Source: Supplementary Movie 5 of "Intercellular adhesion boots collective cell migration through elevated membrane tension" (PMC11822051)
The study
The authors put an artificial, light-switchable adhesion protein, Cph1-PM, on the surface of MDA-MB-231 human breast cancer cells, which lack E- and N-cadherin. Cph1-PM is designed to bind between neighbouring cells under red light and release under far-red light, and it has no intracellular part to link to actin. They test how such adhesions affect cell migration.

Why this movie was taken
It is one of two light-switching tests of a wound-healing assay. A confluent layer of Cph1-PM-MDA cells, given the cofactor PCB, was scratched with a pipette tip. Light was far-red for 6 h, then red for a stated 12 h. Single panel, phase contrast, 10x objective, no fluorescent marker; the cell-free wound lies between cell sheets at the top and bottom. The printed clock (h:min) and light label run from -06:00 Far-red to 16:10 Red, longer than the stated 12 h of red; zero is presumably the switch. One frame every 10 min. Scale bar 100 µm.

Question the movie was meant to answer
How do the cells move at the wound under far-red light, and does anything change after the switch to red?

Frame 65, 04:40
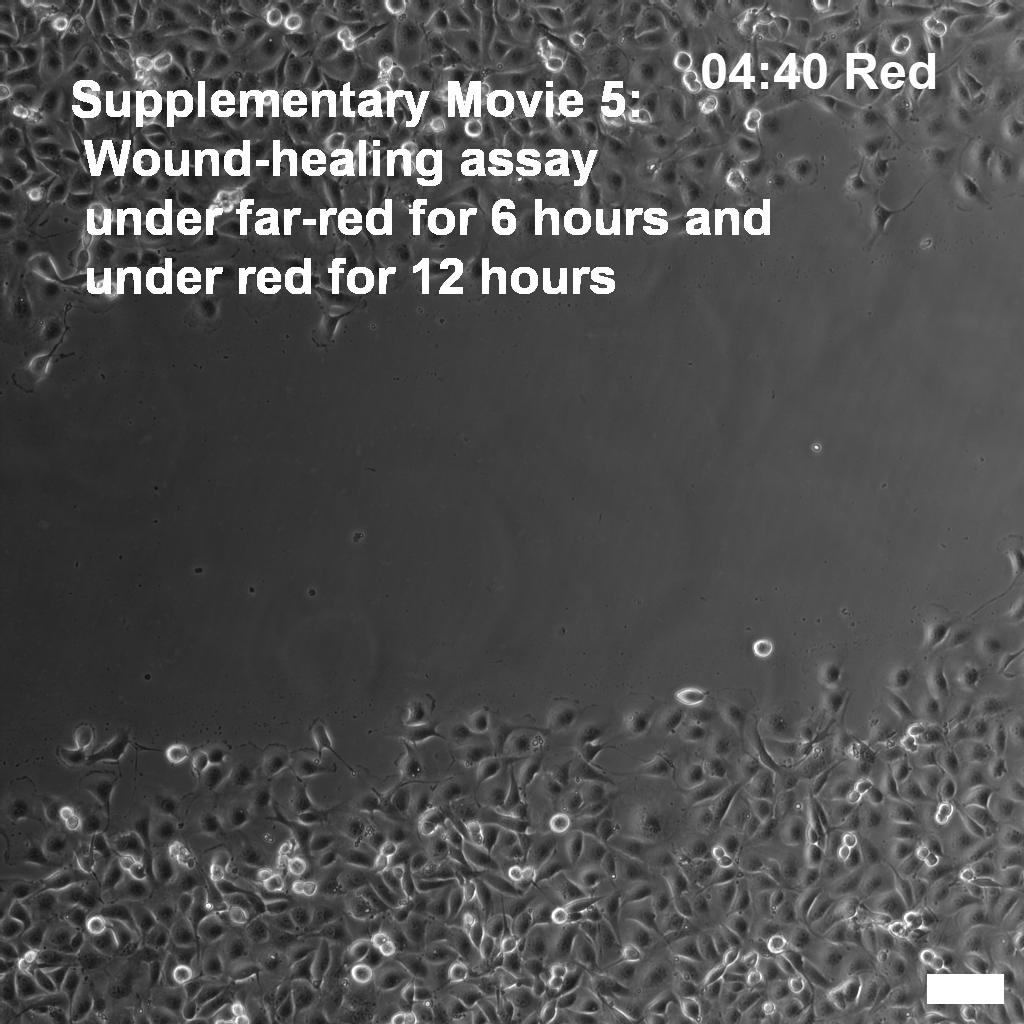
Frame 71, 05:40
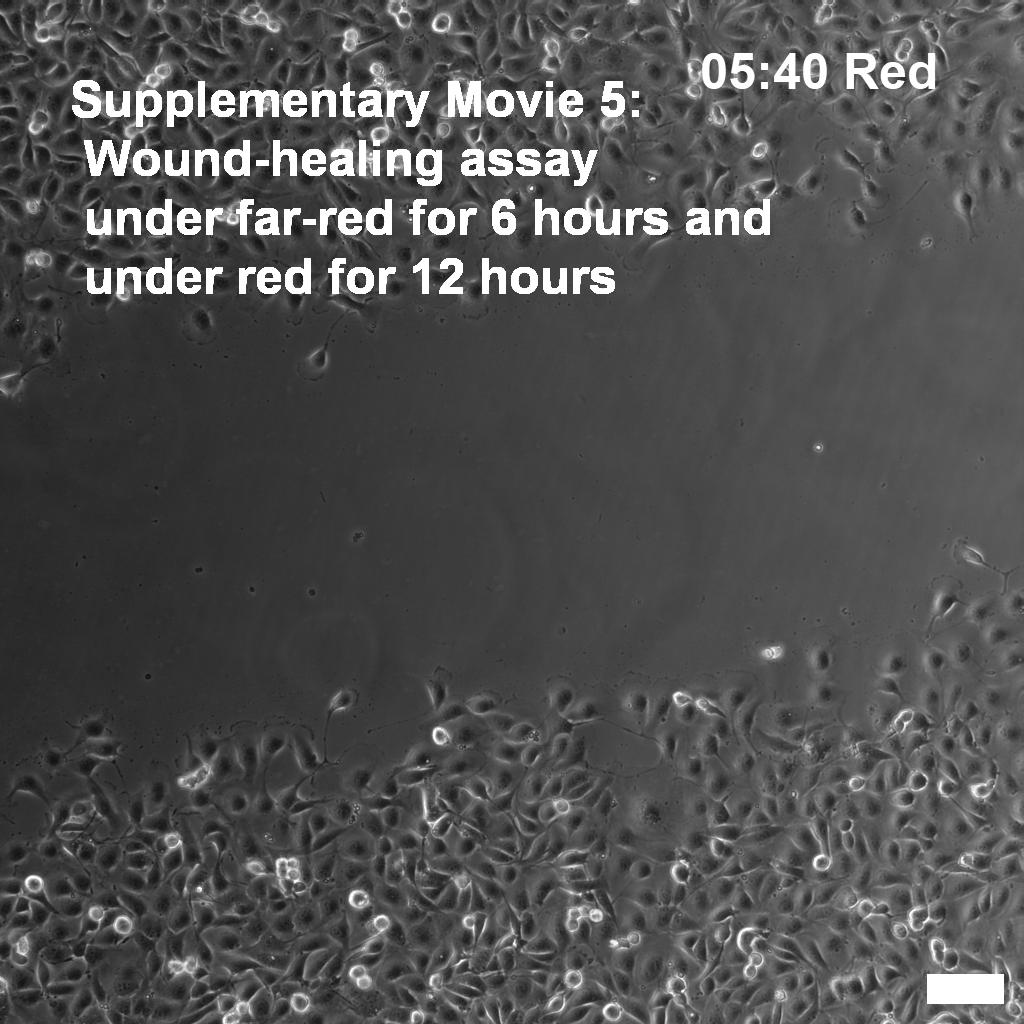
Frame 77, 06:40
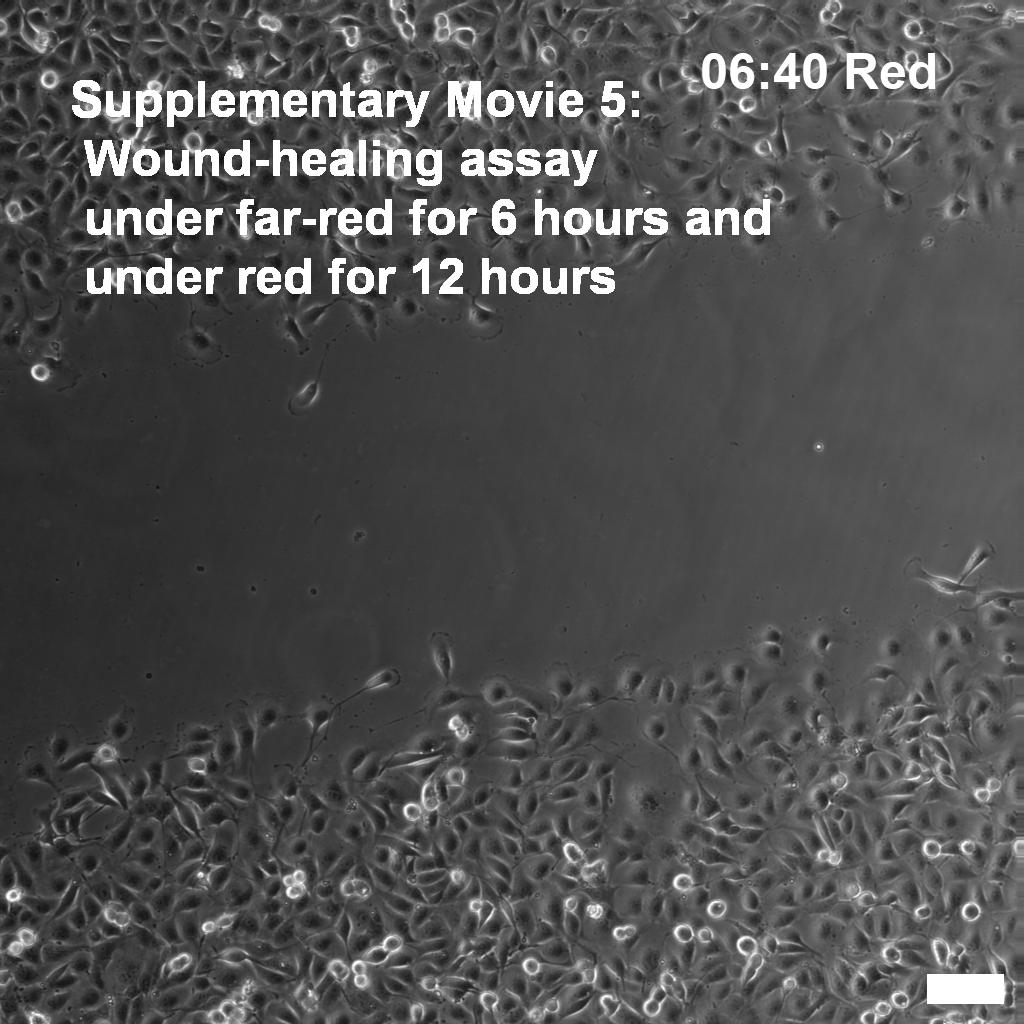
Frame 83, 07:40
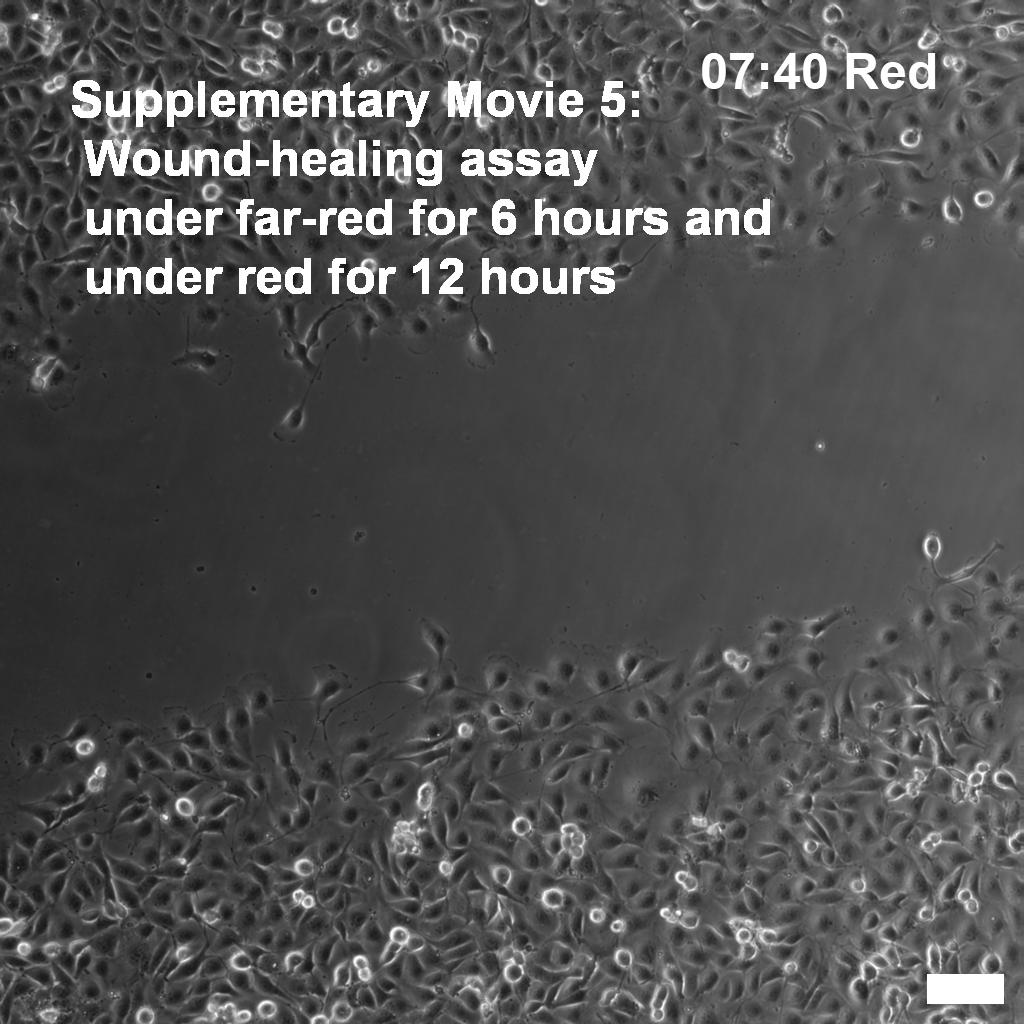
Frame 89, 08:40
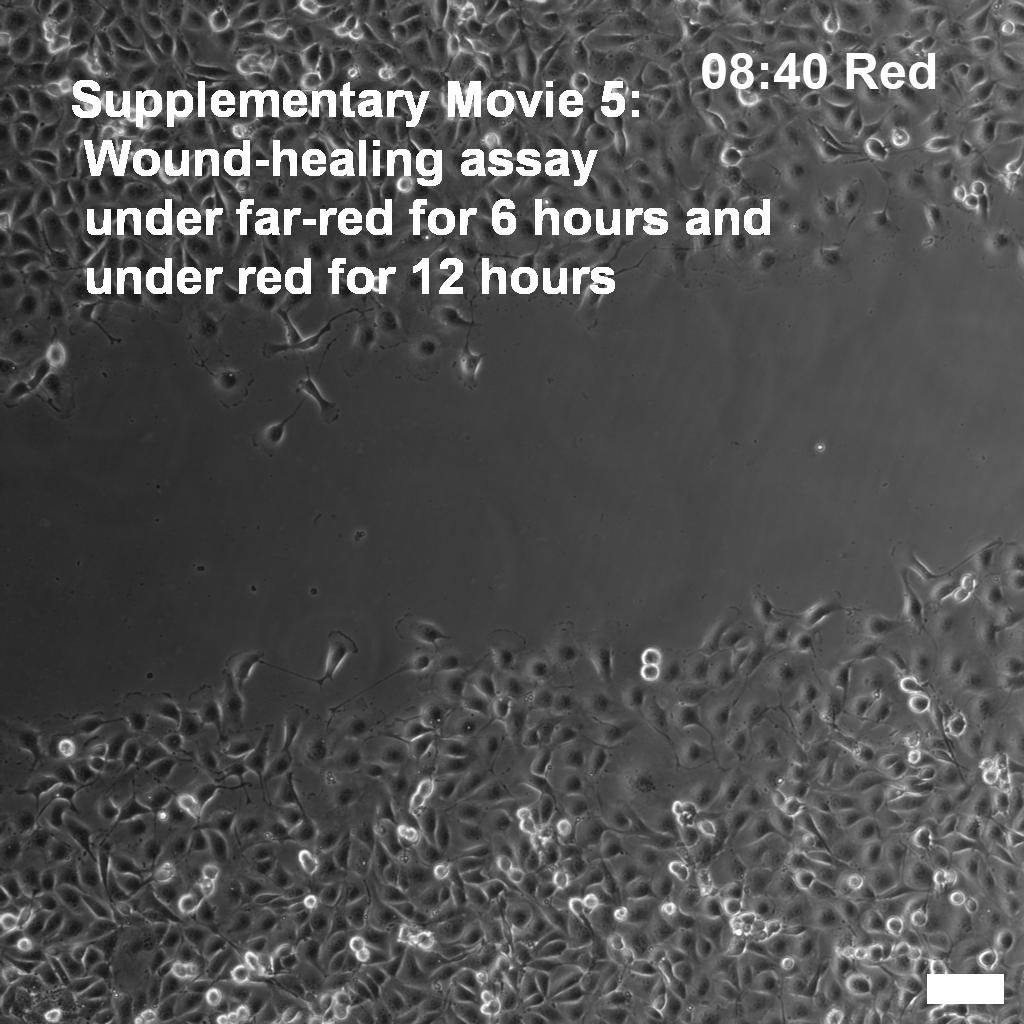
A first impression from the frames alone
Leaders that round up are pulled back along their own tails, while a rounded leader with no visible tether stays put. Seen: the upper spindle leader rounded and moved about 80 µm back along its thread within one 10 min frame interval, far faster than any crawling here. Other tailed cells moved back about 40 µm in 10 min, 70 µm in 40 min and probably 120 µm in 30 min. A leader that rounded ahead of the sheet with no visible tether (from 04:30) and a spindle cell near 12:30 did not recoil, which acts as a natural contrast. Known: cells commonly lose focal adhesions as they enter mitosis. Inference: tails store elastic tension that integrins balance, so rounding reveals where the rear is anchored. Mitosis would then repeatedly undo a leader's advance. Recoil could serve as a force assay for engineered contacts, but the anchor could equally be substrate or neighbour.

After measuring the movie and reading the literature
Dividing front cells slide back along their tails
When these engineered cancer cells at a wound edge rounded up, 11 of 16 that trailed a single tail moved 25 to 130 micrometres within about 40 minutes, against 0 of 9 tailless ones, and this also happened with the artificial adhesion switched off.

What could not be tested comes first: no tail was cut, no adhesion or force was imaged, frames are 10 min apart, and the parental line gave no usable control. The cause is therefore inferred.

What is seen is real. Cells at this wound edge crawl out, some drawing a thin tail. When an isolated spindle rounds up it moves 85 µm back along its thread between two frames, turns, travels on to 127 µm and divides. Another follows the bend of its own tail for 70 µm, then divides. Image drift is far too small to matter.

I hand-measured legible roundings at the front of Movies 5 and 4, plus one in Movie 2, unblinded. Of cells with one tail, 11 of 16 moved at least 25 µm in about 40 min; of tailless cells, 0 of 9 did (p=0.0003). Longer tails went with larger displacement (Spearman 0.64, p=0.008).

Several results narrow this. Five of 16 single-tailed cells stayed below 25 µm. Cells with several processes were mixed, 5 of 12 moving, and not significantly different from single-tailed ones (p=0.086), so balanced pulls are not demonstrated. Only 5 of 16 moved 25 µm or more in the first interval, and three travelled farther than their visible tail. Direction was measured in only six; it was within 5° in three first steps, and the Movie 2 cell is ambiguous. The reader's tailless contrast cell in fact had short opposed processes.

The engineered adhesion need not be active, as far as these counts go: 5 of 8 single-tailed cells in red and 6 of 8 in far-red moved at least 25 µm (sorted by hand). Recoil is therefore not a ready assay for those contacts. Movies 1 and 6 were uninformative; Movies 3 and 7 were not opened.

The most likely account is familiar: on rounding, usually for mitosis, a cell drops its front adhesions and is drawn towards the anchor that remains. Division was confirmed for A and D only. Slow, late and overshooting movements point to continued contraction or towing by neighbours as well as stored tension.

The figure for these movies, Supplementary Fig. 4, plots only closure rate and correlation length, and passages searched in the paper, supplement and review file do not mention the effect. Force-bearing mitotic retraction fibres that can break are known (PMC7614879), as is directional edge retraction (PMC4910015). What remains new is whole-cell setback of front cells that grows with tail length. Its effect on wound closure was not measured.

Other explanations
1. Towing of the rounded cell by neighbours, not its own tail: about 15% as the main cause. For: B, e32, e35, the late turns of A and e25, motion beyond the tail. Against: A, D, e20 first move along their own thread.
2. Active crawling or blebbing back: about 7%. Against: smooth round bodies, motion along the tail. Not excluded at 10 min sampling.
3. Active Cph1-PM contact as the required anchor: about 5%. Against: similar movement in far-red (6/8 vs 5/8). For: some anchors lie beside neighbours; residual adhesion in far-red is possible.
4. Convection or stage motion: <3%. Tailless rounded cells stay put, drift is small.
5. Wrong cell linked between frames: unlikely for isolated A, D, e20; likely enough in C to leave it out.
6. Rounding by stress or death: not A or D, which divide; not scored for the rest.

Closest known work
Nearest opened: PMC7614879 (by passage), MCF10A cells with and without oncogenic Ras. Rounded mitotic cells stay tethered by retraction fibres; Ras-driven contractility severs them and daughters leave the mother's footprint. Same: tethers carry force at rounding and can break. Left as new: displacement of a whole migrating front cell by tens of µm along one tail, and its relation to tail length.
PMC4910015 (opened by passage), HeLa: directional edge retraction during mitotic rounding predicts the spindle axis. Differs: distances are taken from the nucleus, so whole-cell displacement is not the readout.
PMC9106588 (abstract only): CDK1-cyclin B1 drives focal adhesion disassembly at mitotic entry.
PMC10165398 (abstract only): rounding with retraction fibres during partial detachment.
No abstract returned in checks describes tail-dependent setback of leaders; older and closed literature was not reached.

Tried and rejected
Whole-field ring detection picked up spread bright cells and repeated onsets of moving cells, so automated linking was dropped for hand-read coordinates. The first detector script returned nothing. Rejected: a strict tail/no-tail rule (5/16 exceptions); a rule that opposed tails hold the cell (5/12 moved; p=0.086 against single tails); a simple snap-back (5/16 in the first interval); Movie 1 as a no-Cph1 control (no informative tailed roundings). Not run: blinded rescoring, displacement projected on the tail for all 16, division outcome for all 16, and the long-term position of daughters.

